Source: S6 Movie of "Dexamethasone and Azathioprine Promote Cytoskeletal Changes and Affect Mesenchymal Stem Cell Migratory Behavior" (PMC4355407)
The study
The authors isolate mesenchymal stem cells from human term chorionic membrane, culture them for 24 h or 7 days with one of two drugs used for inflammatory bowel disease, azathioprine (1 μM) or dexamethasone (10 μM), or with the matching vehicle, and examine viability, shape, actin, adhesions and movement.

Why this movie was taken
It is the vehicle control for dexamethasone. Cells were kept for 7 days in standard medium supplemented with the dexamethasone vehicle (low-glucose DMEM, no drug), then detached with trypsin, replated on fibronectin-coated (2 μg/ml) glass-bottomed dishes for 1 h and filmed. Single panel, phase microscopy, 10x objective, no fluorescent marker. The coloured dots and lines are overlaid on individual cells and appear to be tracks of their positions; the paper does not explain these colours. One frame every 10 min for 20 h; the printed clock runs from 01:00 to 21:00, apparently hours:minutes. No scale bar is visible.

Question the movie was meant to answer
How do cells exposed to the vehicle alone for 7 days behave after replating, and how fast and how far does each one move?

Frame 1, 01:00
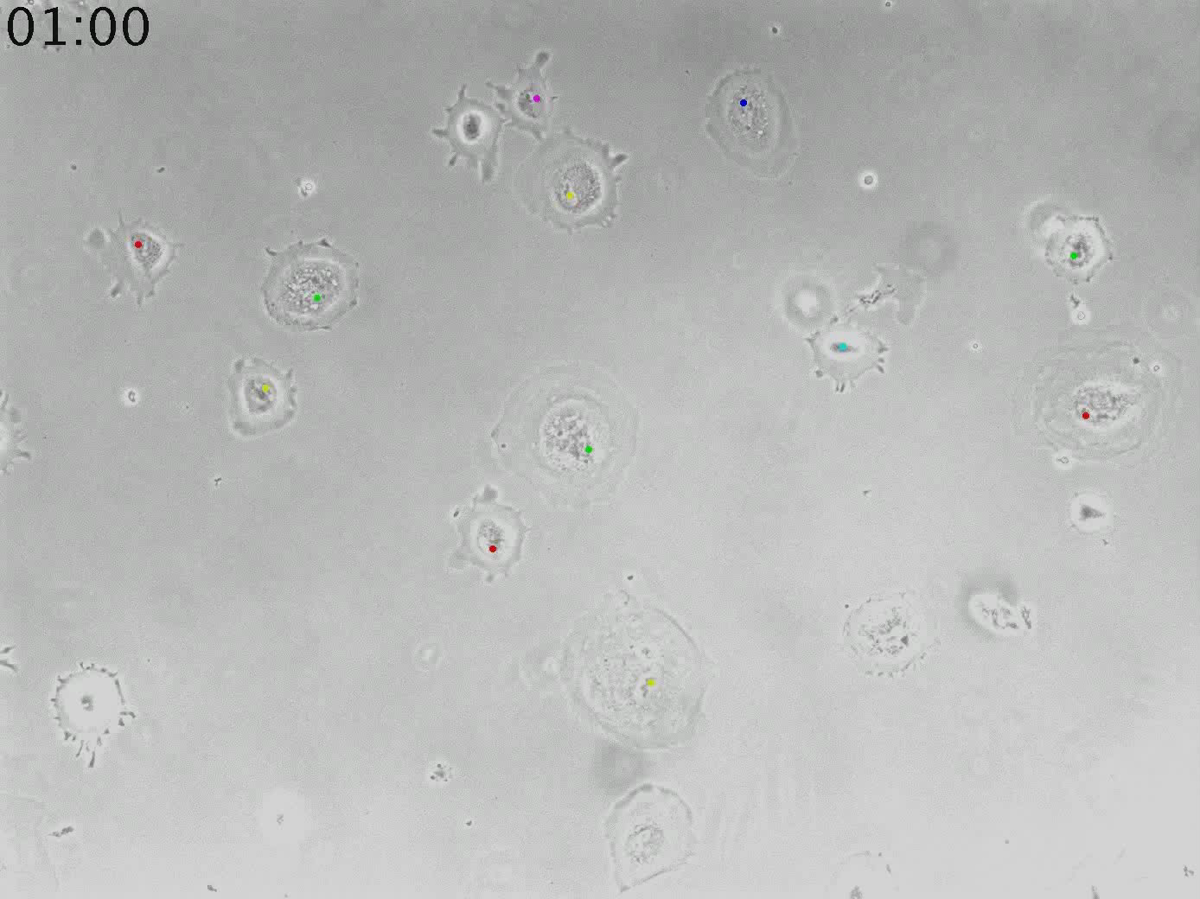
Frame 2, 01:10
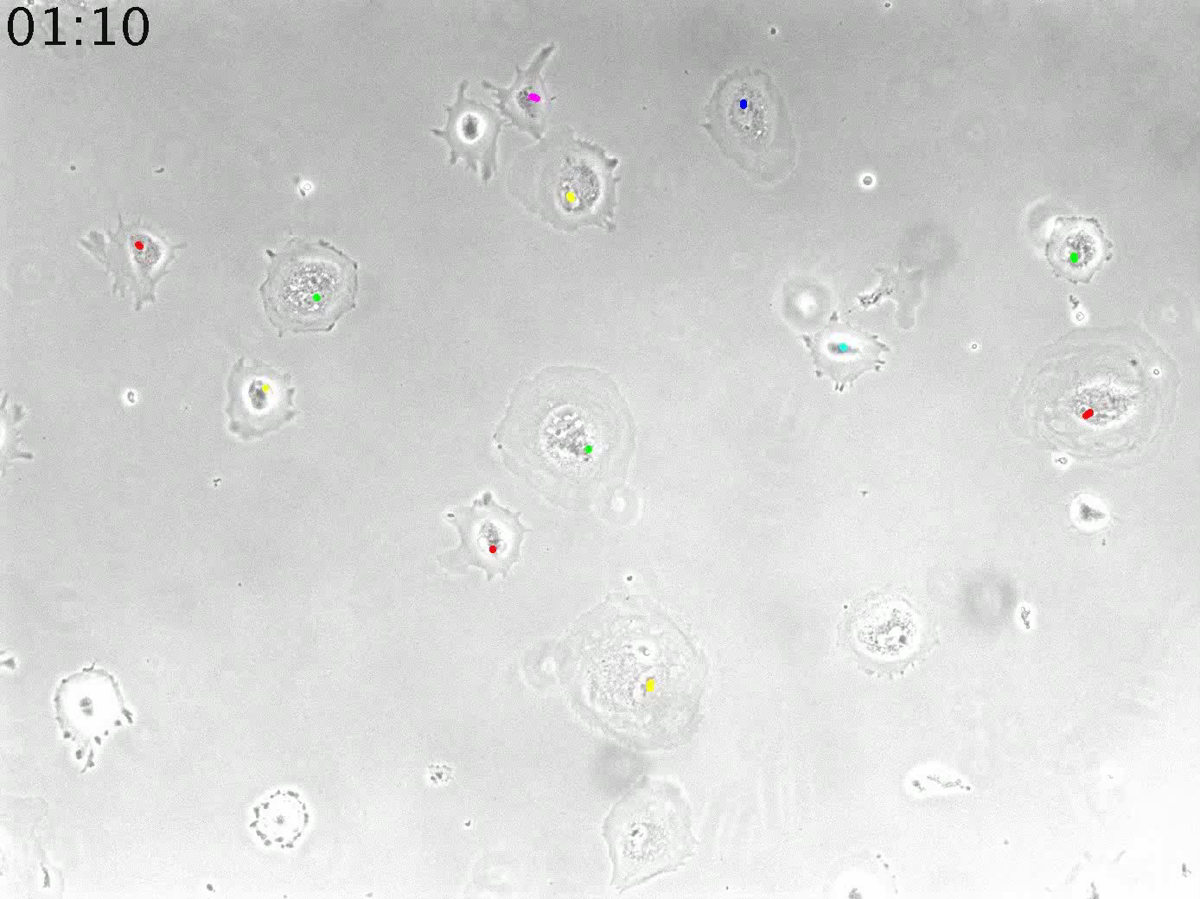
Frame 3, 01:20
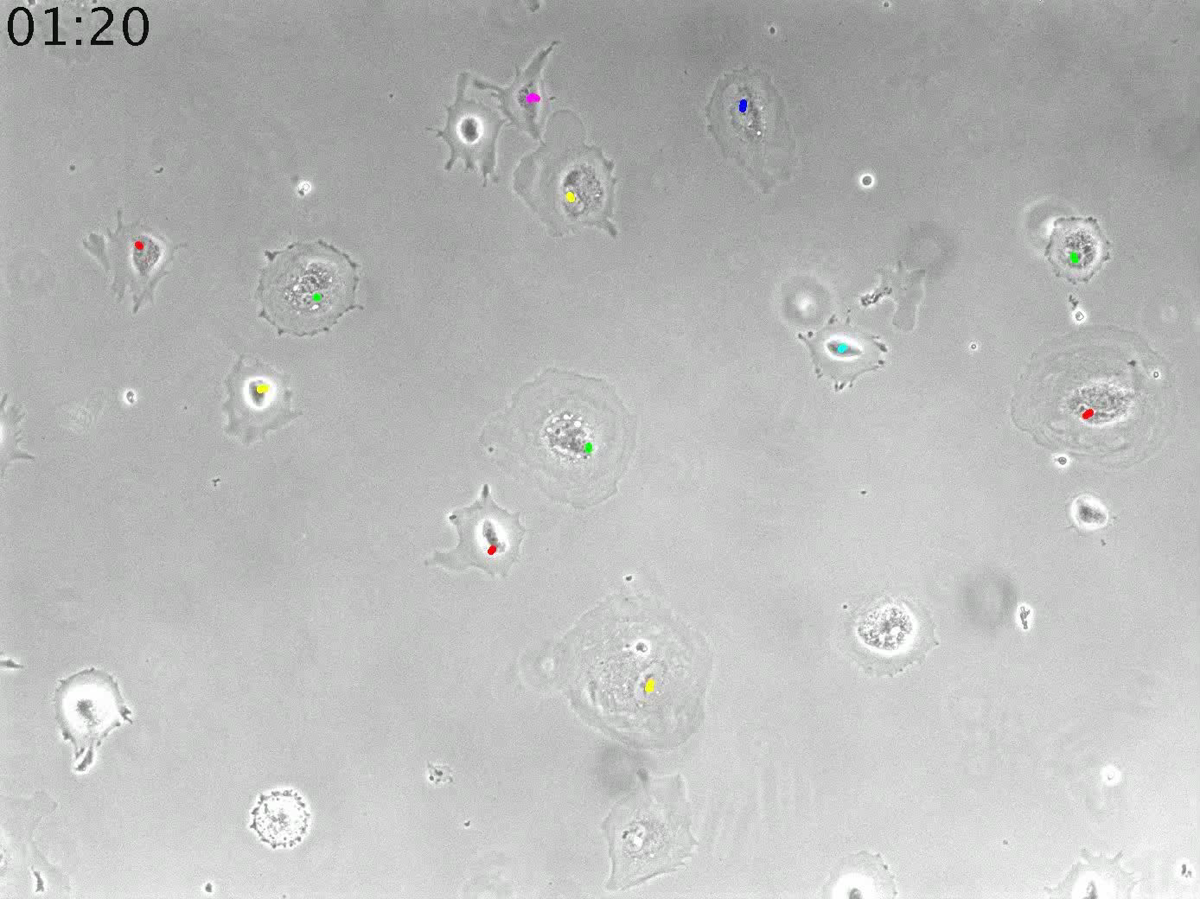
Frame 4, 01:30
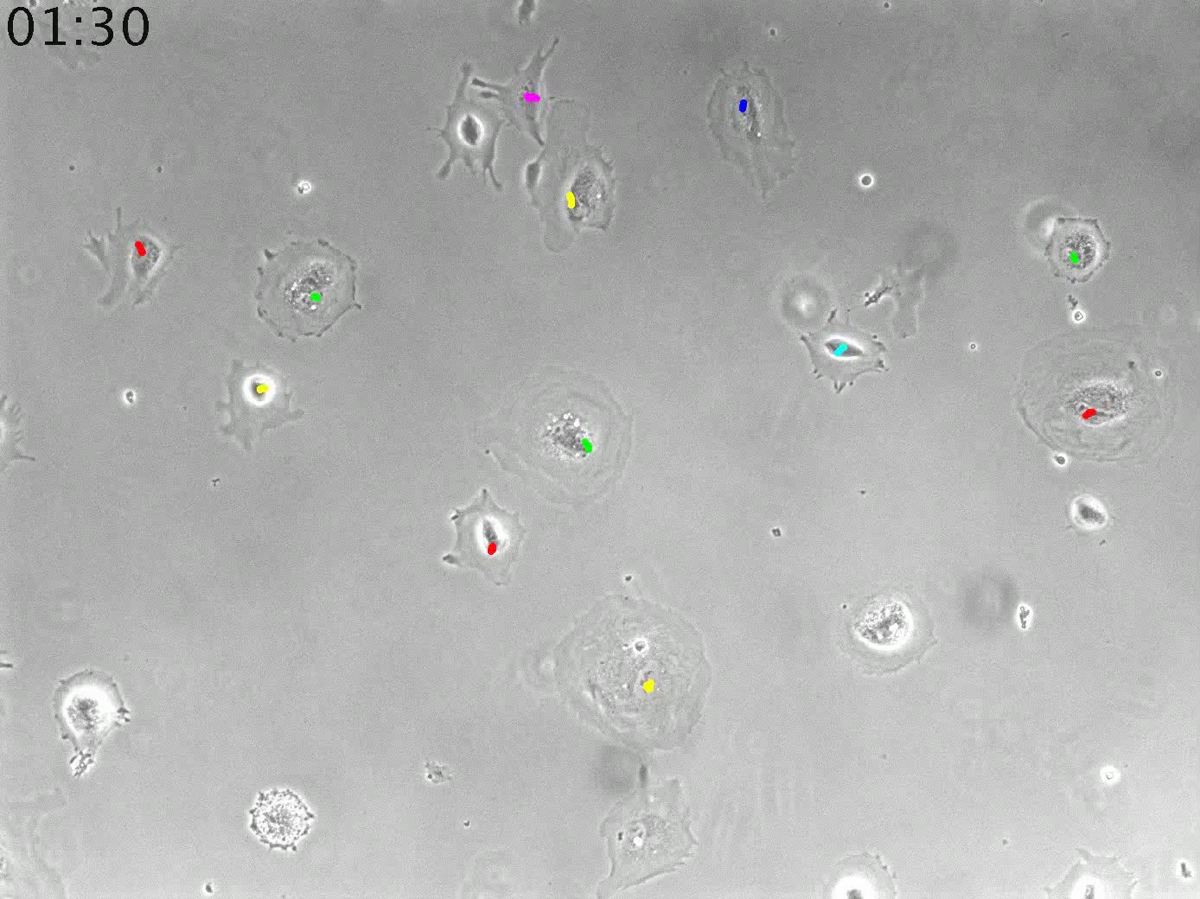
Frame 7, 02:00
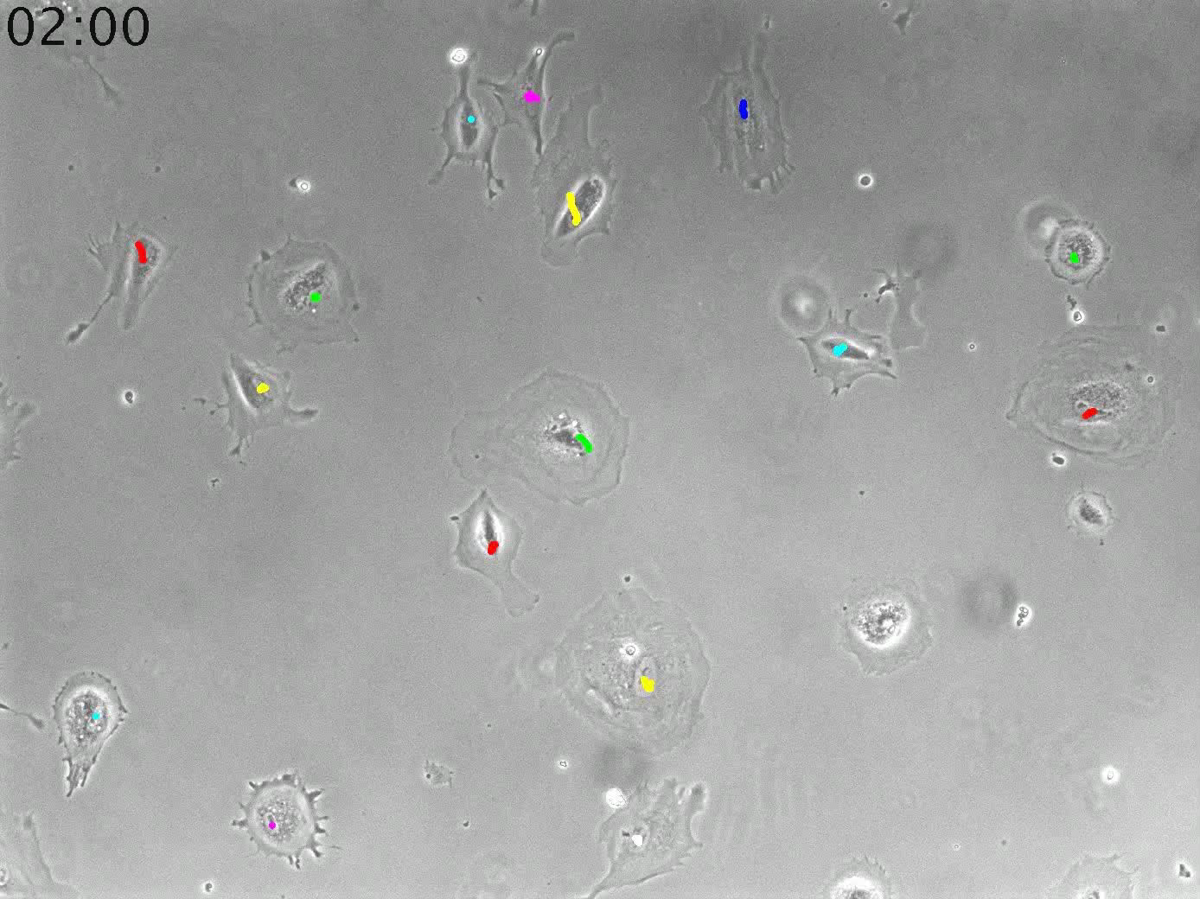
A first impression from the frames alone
A body much smaller than its neighbours stays adherent and keeps remodelling its shape for 20 h. Seen: at 01:00 this small body already has its own thin lamella. It becomes a hooked strand, recoils at one end at about 09:30-09:50, grows sideways into a two-ended strand by about 11:20, turns beaded, then smooths and forks, and it is still changing at 21:00 while the branched cell moves away. Known: nucleus-free cell pieces can polarise and move on flat surfaces. Inference: it may be a cytoplast-like fragment made by trypsin and replating. Nucleus-free activity lasting this long would be notable. A very small intact cell is the main alternative, because phase contrast at 10x cannot exclude a nucleus.

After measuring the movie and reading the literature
A tiny cell-like body keeps reshaping for 20 hours
In a dish of replated stem cells, one small body (a single case) spread, recoiled and branched on and off for 20 hours; it may be a nucleus-free piece of a cell, but no nuclear stain was used and neighbours touched it for much of the film.

What cannot be tested comes first. Calling this body nucleus-free needs a nuclear label, a membrane label and actin poisoning or a viability dye, and no movie has them. The one available test, strand width, fails to discriminate: 8.0 px for the body, 8.2 px for a whole cell's dark core, 8.9 px for a likely fragment. So the interpretation cannot be decided.

The observation holds for one body in one movie. It begins as a granular clump with a thin clear sheet and is smaller than most neighbours, although its size comes from one usable frame. Its lower edge advances about 21 px in the first hour. It then becomes a strand, recoils at 09:30-09:50, grows a fan to the left, narrows, beads, and is smooth and forked at 21:00. Image change in its box is 1.4-2.0 by sixths of the movie, against about 0.4 for a debris bead; drift is at most 0.3 px per frame and no frame repeats.

Much of that change may not be its own. The branched cell's protrusions lie over the strand for about frames 10-53, and another cell's process touches the left end from about frame 66 and again late. Two episodes look self-driven: the first-hour edge advance and the fan at 10:00-11:00. "Adherent and changing for 20 h" is seen; "autonomous for 20 h" is not shown.

One comparison helps and hurts. In the 7-day dexamethasone movie, 1 of 5 others opened, a cell's spindle separates near 06:40 while the parent stays behind. The piece reshapes for about seven hours, then rounds and is nearly still. At least one fragment was therefore shed and active, but that one did not last 20 h. Two other small bodies checked in S4 and S10 were intact cells. I put a nucleus-free fragment at about 60%, a very small cell at 25%, and mainly neighbour-driven change at 15%. Trypsin as the cause is untested.

The passages read and Figs 5, 7 and S2 do not report it; Figs 1-4, 6 and S1 were not opened. The nearest opened paper describes nucleus-free motile blebbisomes from cancer cells and normal fibroblasts, with one video of 25 h. Enucleated fibroblasts respread on fibronectin, and MSCs shed migrasomes. What remains new is at most one flat, branching candidate from MSCs. Live nuclear, membrane and actin labels on many such bodies would settle it.

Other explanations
1. Very small or damaged intact cell with a compact nucleus: about 25%. For: 40 x 8 px clump at frames 1-5; 20-h persistence, which the witnessed fragment did not reach; S2 Fig shows a very thin nucleated spindle cell. Against: clump is beaded and disperses by frame 12. Phase at 10x cannot exclude it.
2. Shape change mainly driven by neighbours: about 15% as the main cause, likely as a contribution. The branched cell's protrusions overlie the strand for about frames 10-53, so stretching and recoil may be its work. A process of the blue-tracked cell reaches the left end from about frame 66, with contact again at frames 94-121, and an out-of-focus object comes into focus there at frames 64-68. Against: edge advance at frames 2-8 and fan growth at frames 55-61 had no visible pulling contact.
3. Retraction fibres or migrasomes: low for the whole body, which makes sheets and forks; probable for beads around it.
4. Passive breakdown: low; smooth strands re-form after beading. No viability dye.
5. Drift, debris or compression: excluded by a check.

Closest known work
NEAREST OPENED: PMC11906356 (passages), blebbisomes: up to 20 um, nucleus-free, motile, released by cancer cells and normal fibroblasts, one video 25 h long. Same: nucleus-free, self-active, long films. Differs: round and blebbing, identity shown by labels. Left as new: at most one flat, branching, adherent candidate from MSCs, with nuclear status unknown.
PMC7500557 (passages opened): enucleated fibroblasts trypsinised and replated on fibronectin spread in 3-5 h; it cites Goldman 1973 and Graham 2018 (not opened) for polarity and migration without a nucleus. Differs: deliberate enucleation.
PMC9926842 (passages opened): MSCs on fibronectin leave retraction fibres and migrasomes up to about 3 um. Same cell type. Differs: smaller, round, no sheets.
PMC12341899 (abstract only) locomotion of enucleated cells; PMC4552846 (abstract only) blebbing anucleate fragments of Dictyostelium and leukocytes.

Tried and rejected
- Strand width as a test for a nucleus: not discriminating (8.0 px body, 8.2 px whole-cell core, 8.9 px S10 fragment).
- Background box bg2 lay over cells; the S10 background box was crossed by a cell (values to 1.8, quiet values 0.26-0.48). S10 activity before rounding is therefore read together with the frames, not alone.
- Automatic segmentation merged the body with neighbours or floating objects in most frames tried; only frame 5 is used.
- A small star-shaped body in S4 proved to be a late-settling whole cell that then migrates; a small S10 cell likewise. Small size alone is thus a poor guide: 2 of 2 checked were intact cells.
- The small round body at x 1085, y 545 in the main movie stays active (0.88-1.37) but may be a small cell.
- The rod left by the branched cell (frames 56-119) loses its lower part and ends as a ball; its origin is hidden under the track line.

